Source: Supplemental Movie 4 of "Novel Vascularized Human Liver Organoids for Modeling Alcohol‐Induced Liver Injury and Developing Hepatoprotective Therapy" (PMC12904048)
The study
The authors build liver organoids from human reprogrammed hepatocyte-like cells (hrHLs), either alone (rHLOs) or mixed with endothelial cells (HUVECs) and umbilical mesenchymal stem cells (3HLOs). They embed them in type I collagen around a HUVEC-lined central channel (the "microvessel") and test how organoid and channel interact.

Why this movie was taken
The text cites it for the rHLO chip, without added HUVECs or mesenchymal cells in the organoids. Medium with FITC-labelled 70 kDa dextran is perfused through the central channel. Green shows the fluorescent dextran; the methods also describe GFP-HUVECs lining the channel, so some green could come from these cells. Single panel, fluorescence only. One frame every 30 s, printed clock 00:00 to 05:00 (mm:ss). The channel was cast around a 220 µm needle; the length of the scale bar is not stated for the movie. The movie has no descriptive caption or organoid label, so the organoid type comes from the text.

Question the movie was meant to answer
Where is the perfused dextran over the 5 min, in the channel, the surrounding collagen and the neighbouring organoids?

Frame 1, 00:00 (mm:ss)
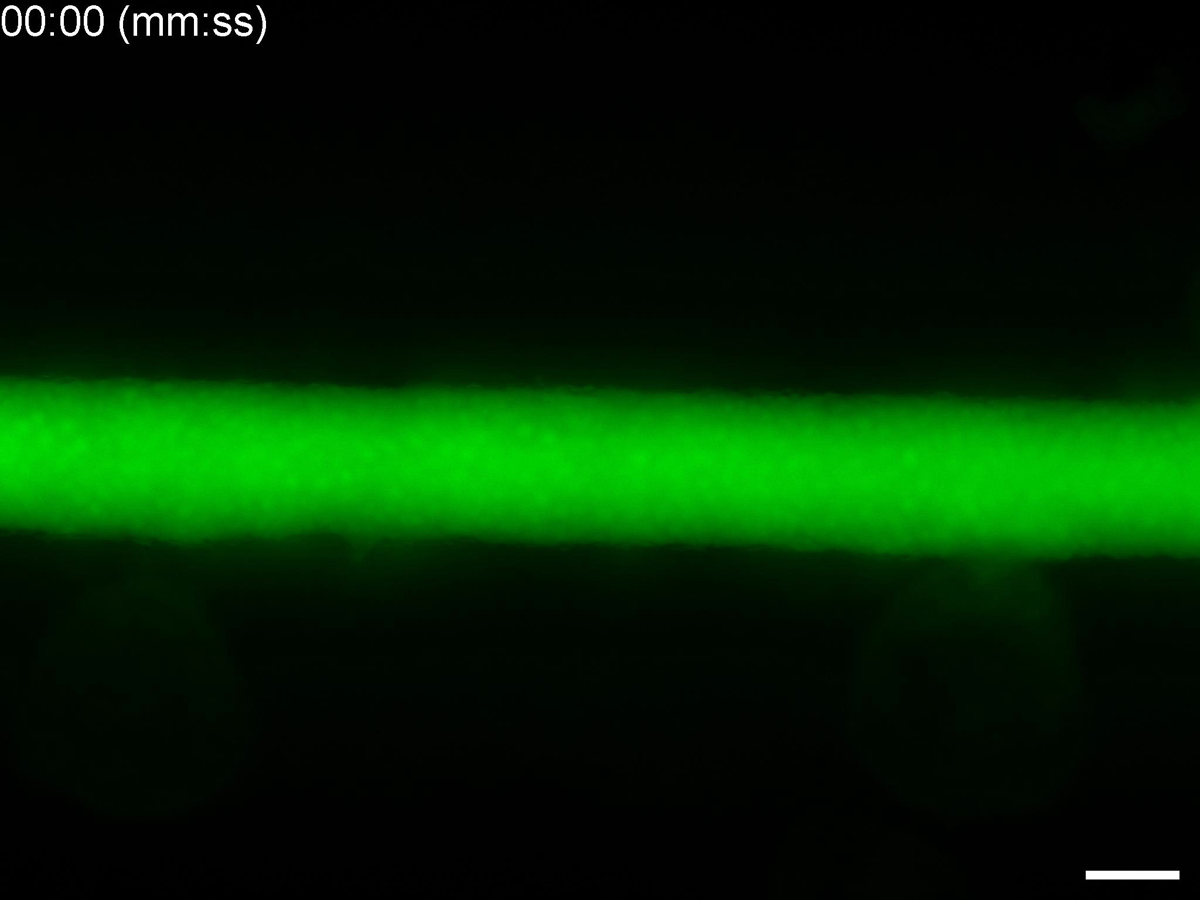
The system is a minimal liver vessel: a HUVEC-lined channel running through type I collagen, with hepatocyte-like organoids embedded beside it. Endothelial cells joined by junctions normally hold back large solutes. 70 kDa dextran, close to albumin in size, should cross such a lining slowly through gaps between cells or by vesicle transport, whereas collagen barely slows it: in other work a 2.1 mg/mL collagen gel cut the diffusion of similar-sized molecules by only a few percent, from about 45 µm²/s for 40 kDa dextran [PMC3842966]. Dextran that escapes could therefore spread 150 to 200 µm in 5 min, and the movie tests whether it stays in the channel, enters the matrix or reaches the organoids, which by design have no endothelial cells of their own to form a connecting network.

The lumen is already full of dextran at the first time point, bright along its whole length with a sharp boundary, while most of the collagen is dark. The lining is therefore probably holding most of it, although GFP-HUVECs may add to the signal and could account for its speckle. The haze just outside the wall already has up to about a fifth of the lumen's brightness and is uneven along it, strongest around a small spur, so some dextran has probably leaked before the clock started; out-of-focus light may contribute, and the spur itself could be a sprout. Two rounded organoids lie on one side, one almost touching the wall, with part of a third farther out. Both near ones glow faintly, most toward the channel. This could be hepatocyte autofluorescence, scattered light or dextran that arrived earlier; without a pre-perfusion frame, these cannot be separated.

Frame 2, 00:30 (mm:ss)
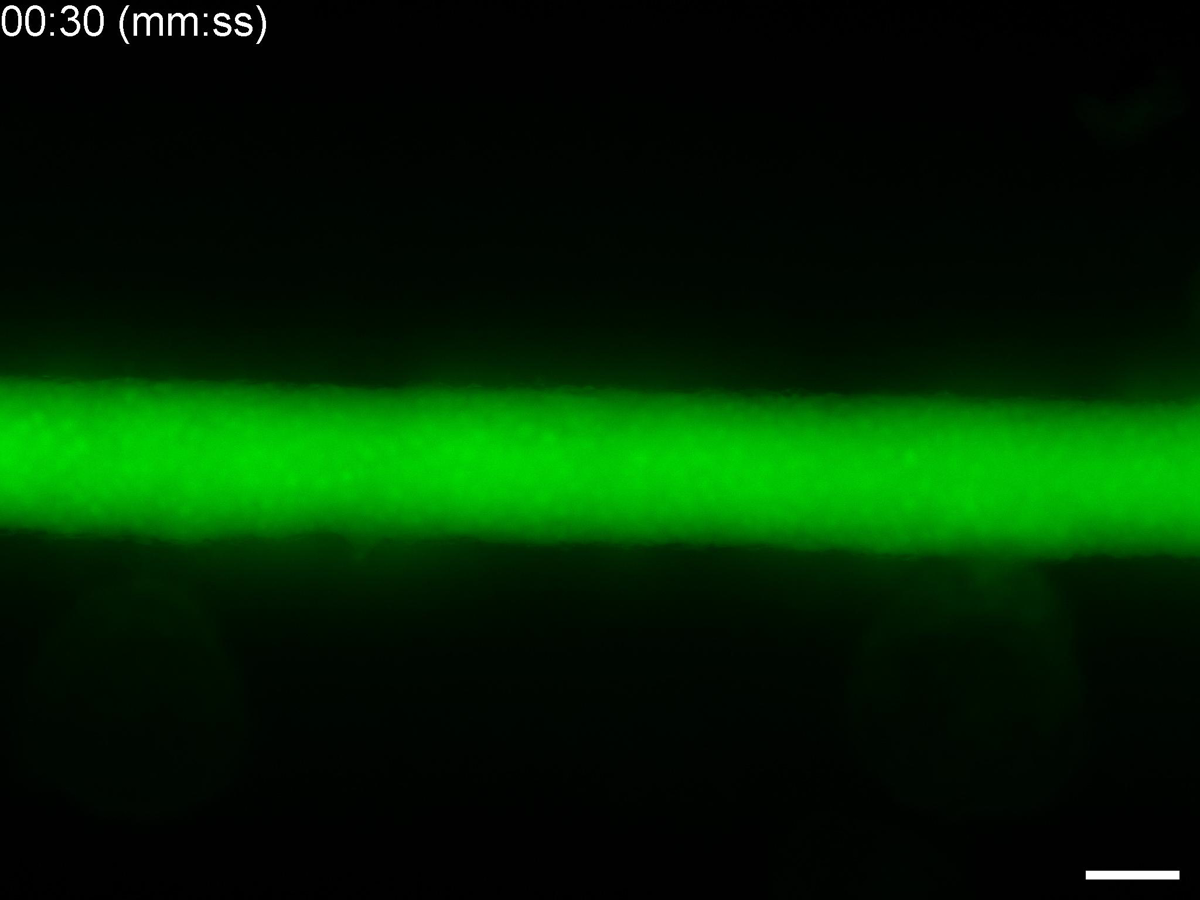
A little dextran is probably crossing the endothelial lining and beginning to diffuse into the collagen. The haze beside both walls is slightly stronger and wider than 30 s ago, including around the spur, while lumen brightness has hardly changed, so stray light from a brighter channel is an unlikely cause. The distance fits diffusion: at tens of µm²/s, typical for 70 kDa dextran in collagen gels, molecules would move roughly 50 µm in 30 s. The rise is small, however, and needs to continue before it counts as firm evidence of leakage.

The spur keeps its shape, so it is probably a fixed irregularity or cell protrusion at the wall rather than an advancing jet of dextran. The speckles also stay in place, which suggests they belong to the lining, perhaps GFP-HUVECs, rather than to the flowing medium. The channel-facing parts of both organoids gain only a trace, less than the gel between them at the same distance from the channel. Dextran above or below the organoids would do this, so there is no evidence yet of dextran entering them.

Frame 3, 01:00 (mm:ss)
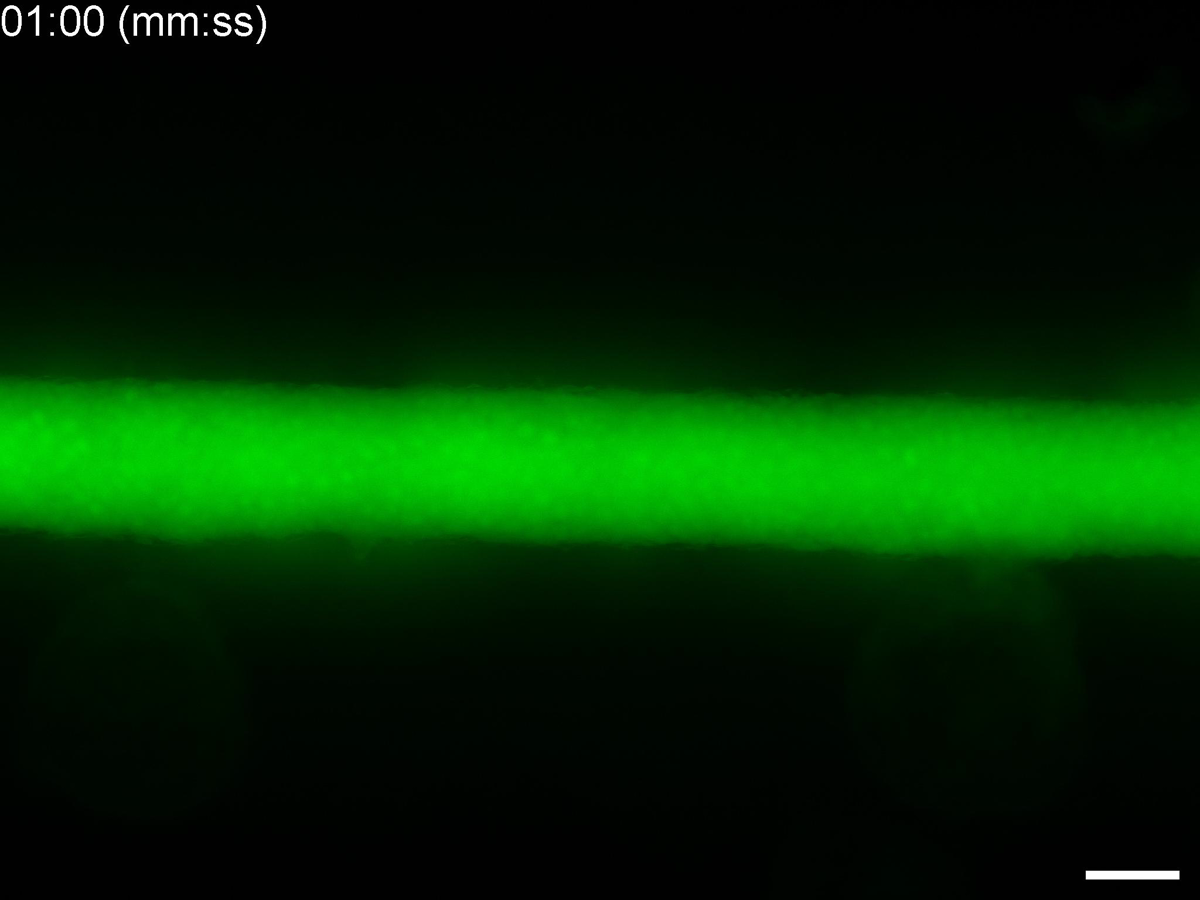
Dextran leakage through the endothelial lining now looks more convincing, because the haze in the collagen has strengthened and widened for a second interval while lumen brightness stays nearly constant. A steady lumen with a growing halo is what a slow leak from a continually refilled channel should produce.

The leak is uneven along the vessel. The haze is stronger around the spur and along parts of the opposite wall, with a weaker stretch between brighter ones. This suggests that dextran escapes mainly where junctions are loose or the HUVEC layer is incomplete, although the lining cells cannot be resolved here. The halo still fades smoothly away from the wall, as expected for diffusion, but pressure-driven seepage could contribute.

Both organoids are slightly brighter on their channel-facing sides, by about half as much as the gel between them at the same distance from the channel. Dextran in the collagen above or below them would look the same, so uptake remains unproven. The smaller gain is what bodies that displace dextran-bearing gel would show.

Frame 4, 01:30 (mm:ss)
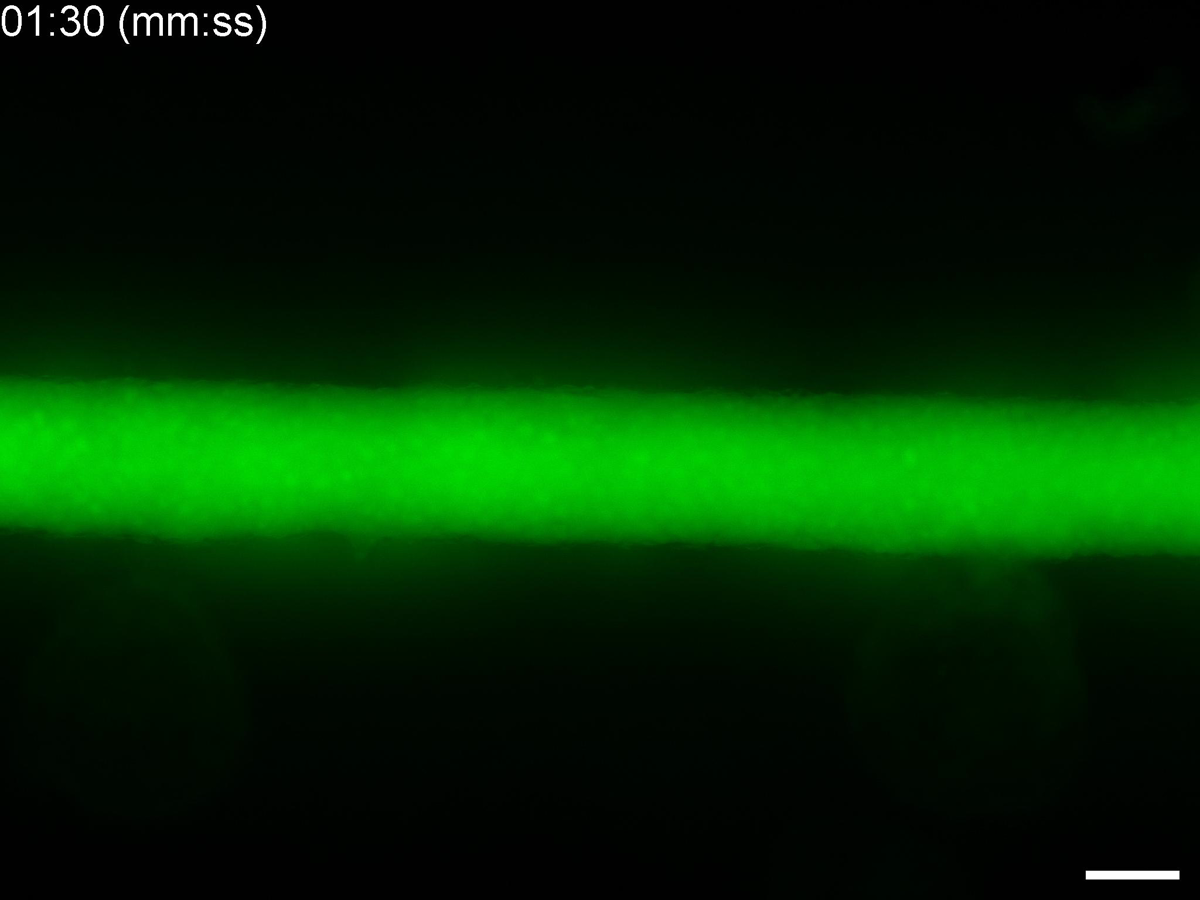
Dextran keeps leaving the vessel and spreading through the collagen. The halo has strengthened and reached farther on both sides for a third interval, while the lumen stays about equally bright. If the channel has kept its cast width, the haze in the leakier stretches now falls to a tenth of the lumen's brightness roughly 125 to 140 µm from the wall, about twice the distance at the first time point. Diffusion at about 40 µm²/s would carry dextran about this far in 90 s, especially as some had probably escaped before the clock started, though seepage and out-of-focus light could add to it.

The collagen around the spur is brightening and the spur now stands out less, while its outline has not advanced. This supports a fixed feature of the wall, with dextran escaping along a broader stretch of lining around it. The weaker stretch on the opposite wall remains, so the HUVEC barrier is probably tighter there and sideways diffusion has not yet evened out the difference.

The channel-facing sides of both organoids gain another trace of signal, again about half of what the gel between them gains. Dextran is thus building up around the organoids faster than any signal within their outlines, and uptake remains unsupported.

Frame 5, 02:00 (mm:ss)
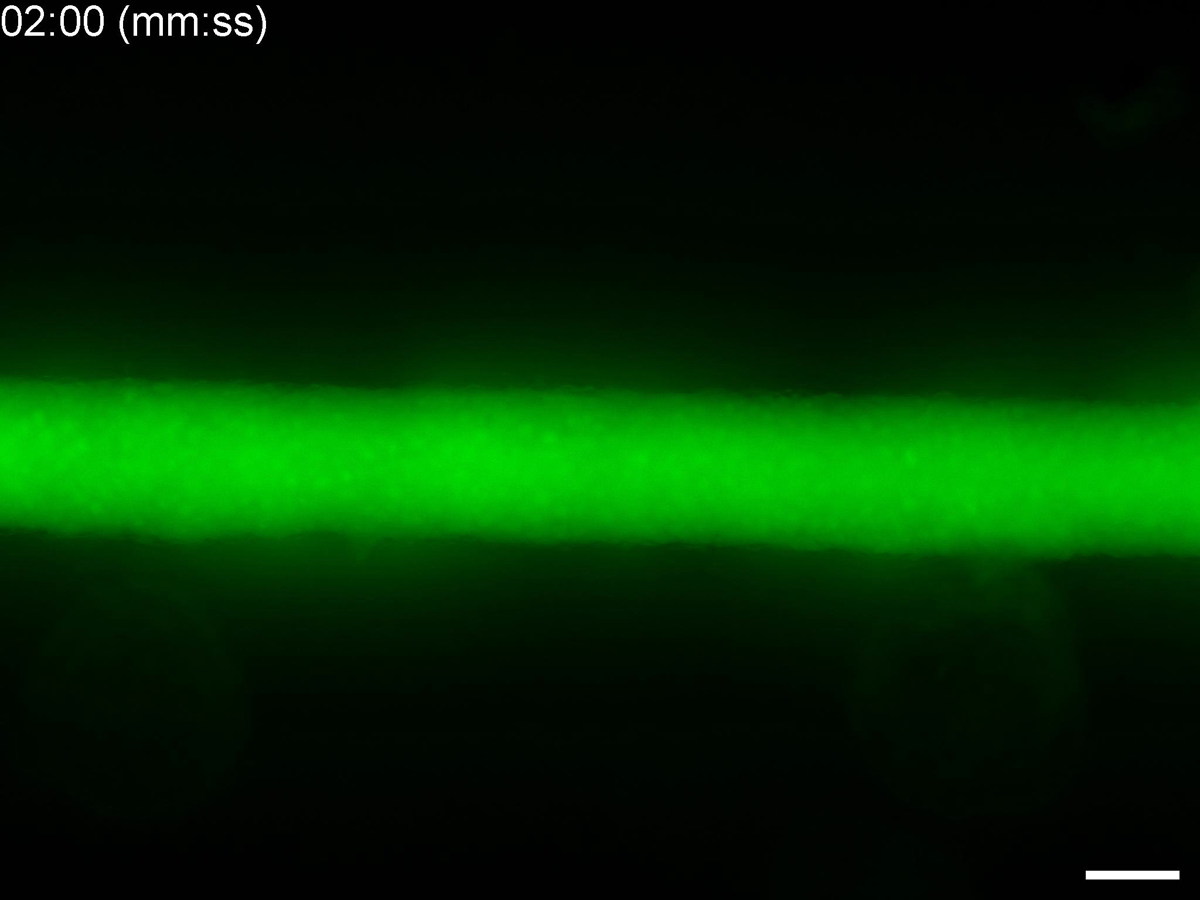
The vessel goes on leaking dextran slowly, and the collagen beside both walls is a little brighter and its haze a little wider than 30 s ago, while the lumen holds steady. The change is gradual rather than sudden, so the HUVEC lining is probably leaking through existing weak points rather than newly failing. The step is smaller than the first ones. Diffusion also predicts this pattern: as dextran fills the gel beside the wall, the difference driving it across the lining shrinks, and the outer edge of the haze advances more and more slowly.

The tighter stretch of lining still has less dextran beside it, though the collagen there is also brightening a little, perhaps from sideways spread out of its leakier neighbours. The spur and the speckles stay fixed.

The nearer organoid's flanks are slightly brighter than its interior, but they were so at the first time point, by about the same small margin. On the flank between the two organoids, the contrast between its rim and the gel outside is falling as the gel fills. The rim is therefore unlikely to be dextran collecting around the outer cells and is more probably the organoid's own glow. The channel-facing sides of both organoids brighten slightly, less than the gel.

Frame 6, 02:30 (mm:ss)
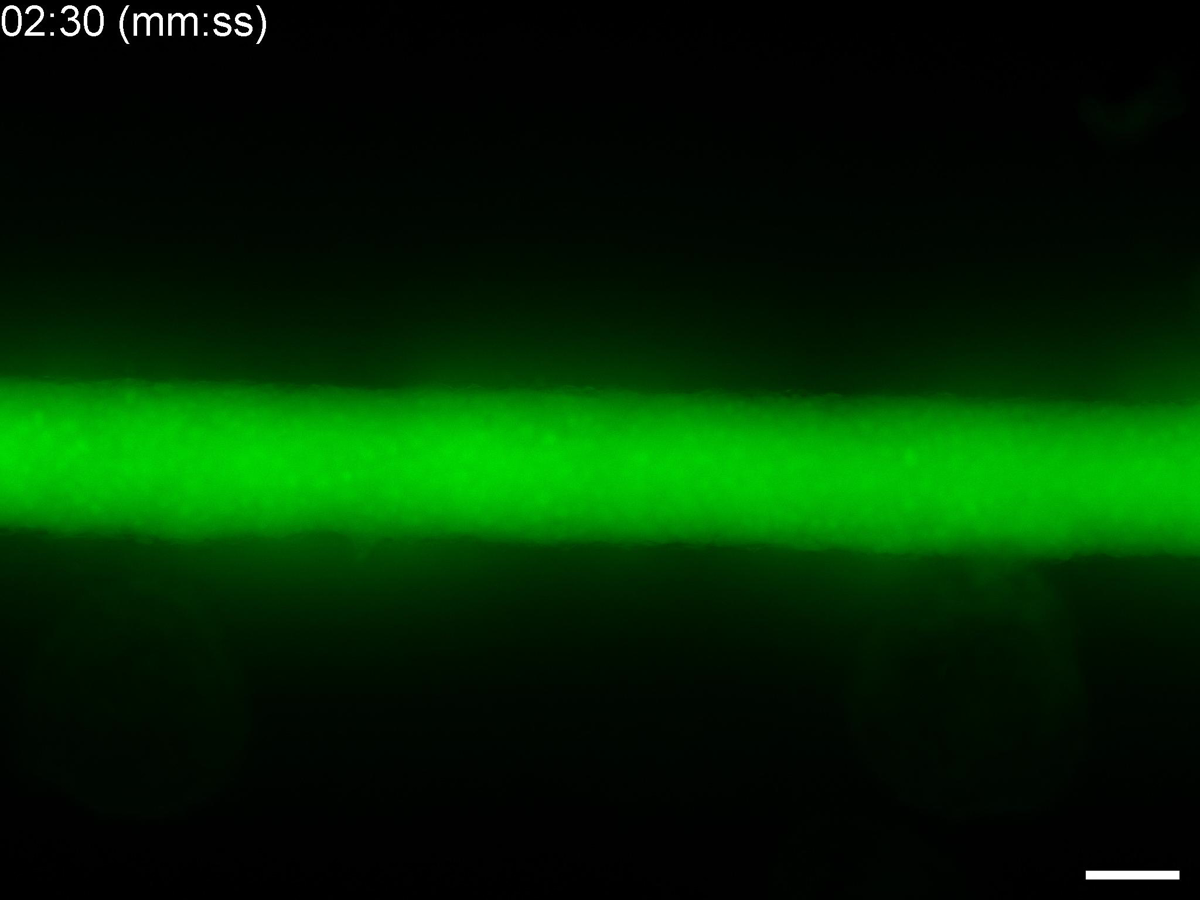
Dextran continues to escape through the HUVEC lining and build up in the collagen. The haze is again slightly stronger along both walls, while the lumen, which perfusion keeps supplied, holds its brightness. The near-wall gain is only about half that of the last interval, but the faintest background darkens in one step over the whole field in this frame, a display change that may hide part of the gain and makes the haze's outer edge hard to judge. Slow passage through lasting weak points followed by diffusion still fits, with no sign that the barrier has suddenly opened.

The leak keeps its uneven pattern: haze is still strongest around the unmoving spur and along the same stretches of the opposite wall. The weaker stretches between them are filling in only slowly, so local differences in the lining probably still outweigh sideways mixing.

Both organoids are faintly outlined, as they have been from the start, including on their far sides, where the dextran haze is weakest. Part of that glow is therefore probably autofluorescence or scattered light, which further weakens any case that dextran explains the nearer organoid's rim. Neither interior brightens in this interval, so entry remains unproven.

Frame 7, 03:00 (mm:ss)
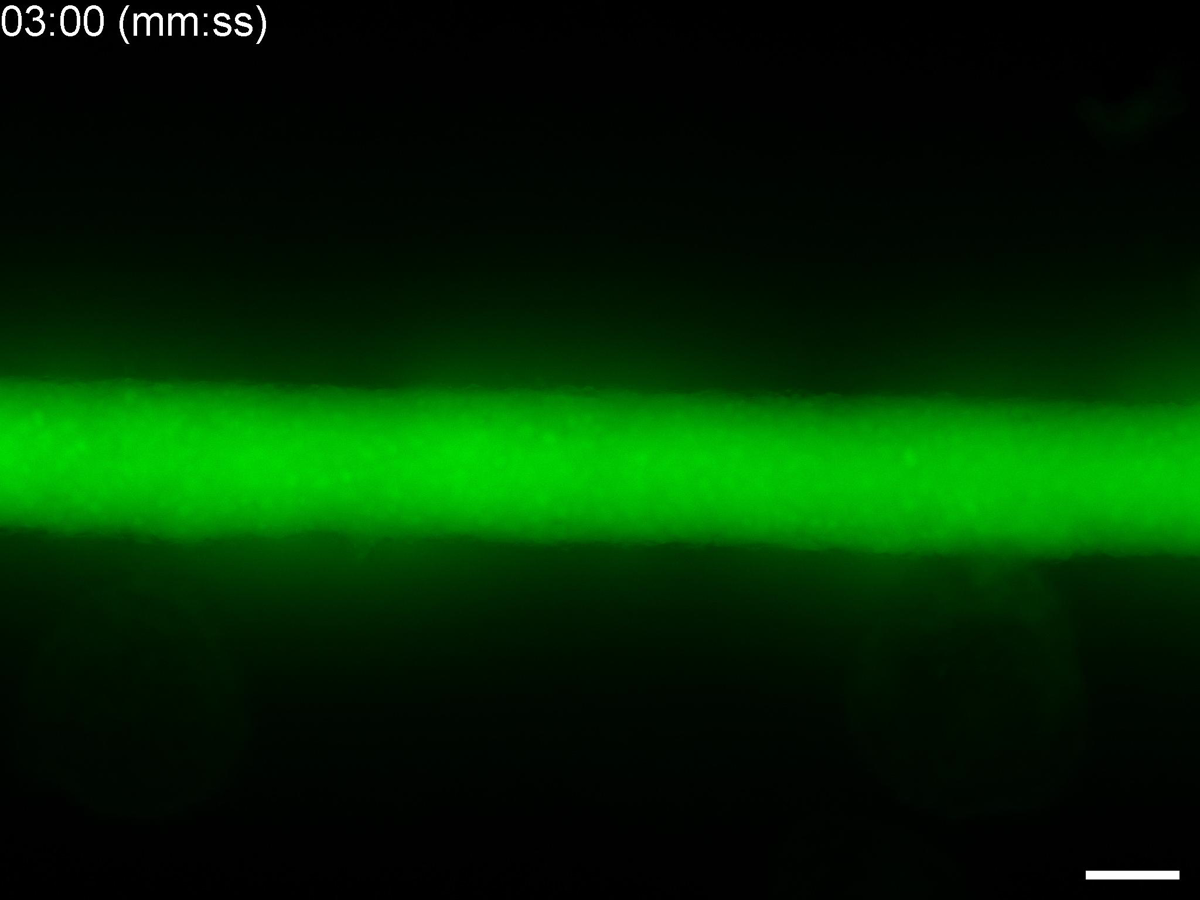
The lining keeps leaking dextran at a slow rate. The collagen gains only slightly in brightness and breadth of haze beside both walls, and the lumen stays level, so perfusion is probably still replacing what escapes. Leaked dextran is accumulating outside the wall: around the spur, the surrounding collagen has come so close to the spur's own brightness that its outline is fading, though it has neither moved nor grown. The less leaky stretches of the opposite wall still lag, so the weak points in the HUVEC layer probably persist.

The nearer organoid's rim is no clearer than before relative to the gel beside it. The interiors of both organoids rise by a trace, no more than the gel at the same distance, and their channel-facing sides rise by about half as much as the gel does. Tightly packed hepatocyte-like cells could be keeping dextran out, with the small rise coming from dextran in collagen above or below. So far the dextran reaches the matrix around the organoids, with no demonstrated route into them.

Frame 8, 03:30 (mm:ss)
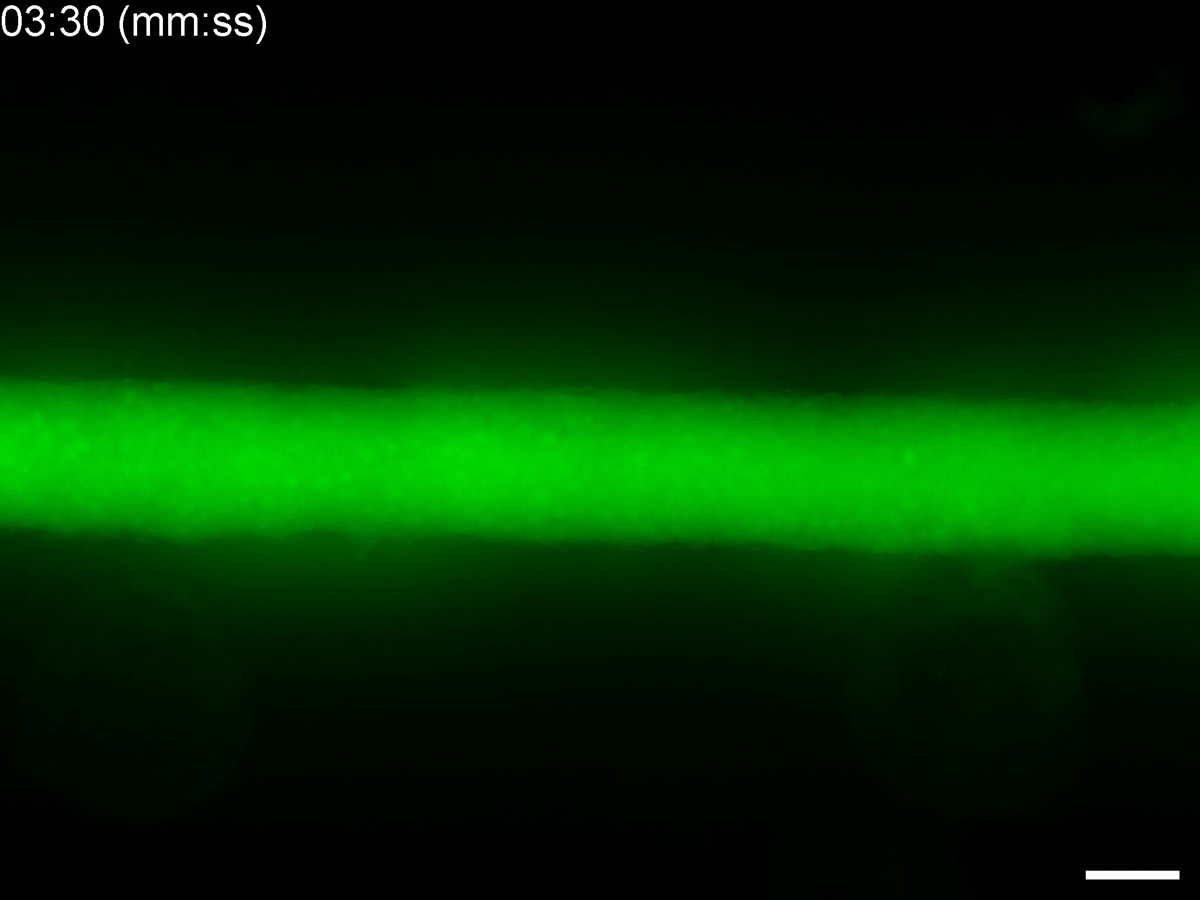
The lining still leaks dextran slowly. The collagen beside both walls gains a little more signal while the lumen stays level, so perfusion is probably still replacing what escapes. The step is about as small as the last one, and the leakier stretches remain ahead of the others, which argues against either a new breach or resealing of the HUVEC layer on this timescale.

As the collagen fills, the wall itself shows as a thin, ragged fringe with a few brighter flecks between the lumen and the haze. It has been there from the start and does not move, and signal still falls steadily from the lumen across it into the gel. The fringe is probably the endothelial layer or the rough face of the cast collagen; the flecks could be GFP-HUVECs at the edge of the lining.

The channel-facing sides of both organoids gain about half as much signal as the gel between them, and their interiors no more than the gel at the same distance. Dextran around them is not visibly concentrating in either, so the movie still shows no entry.

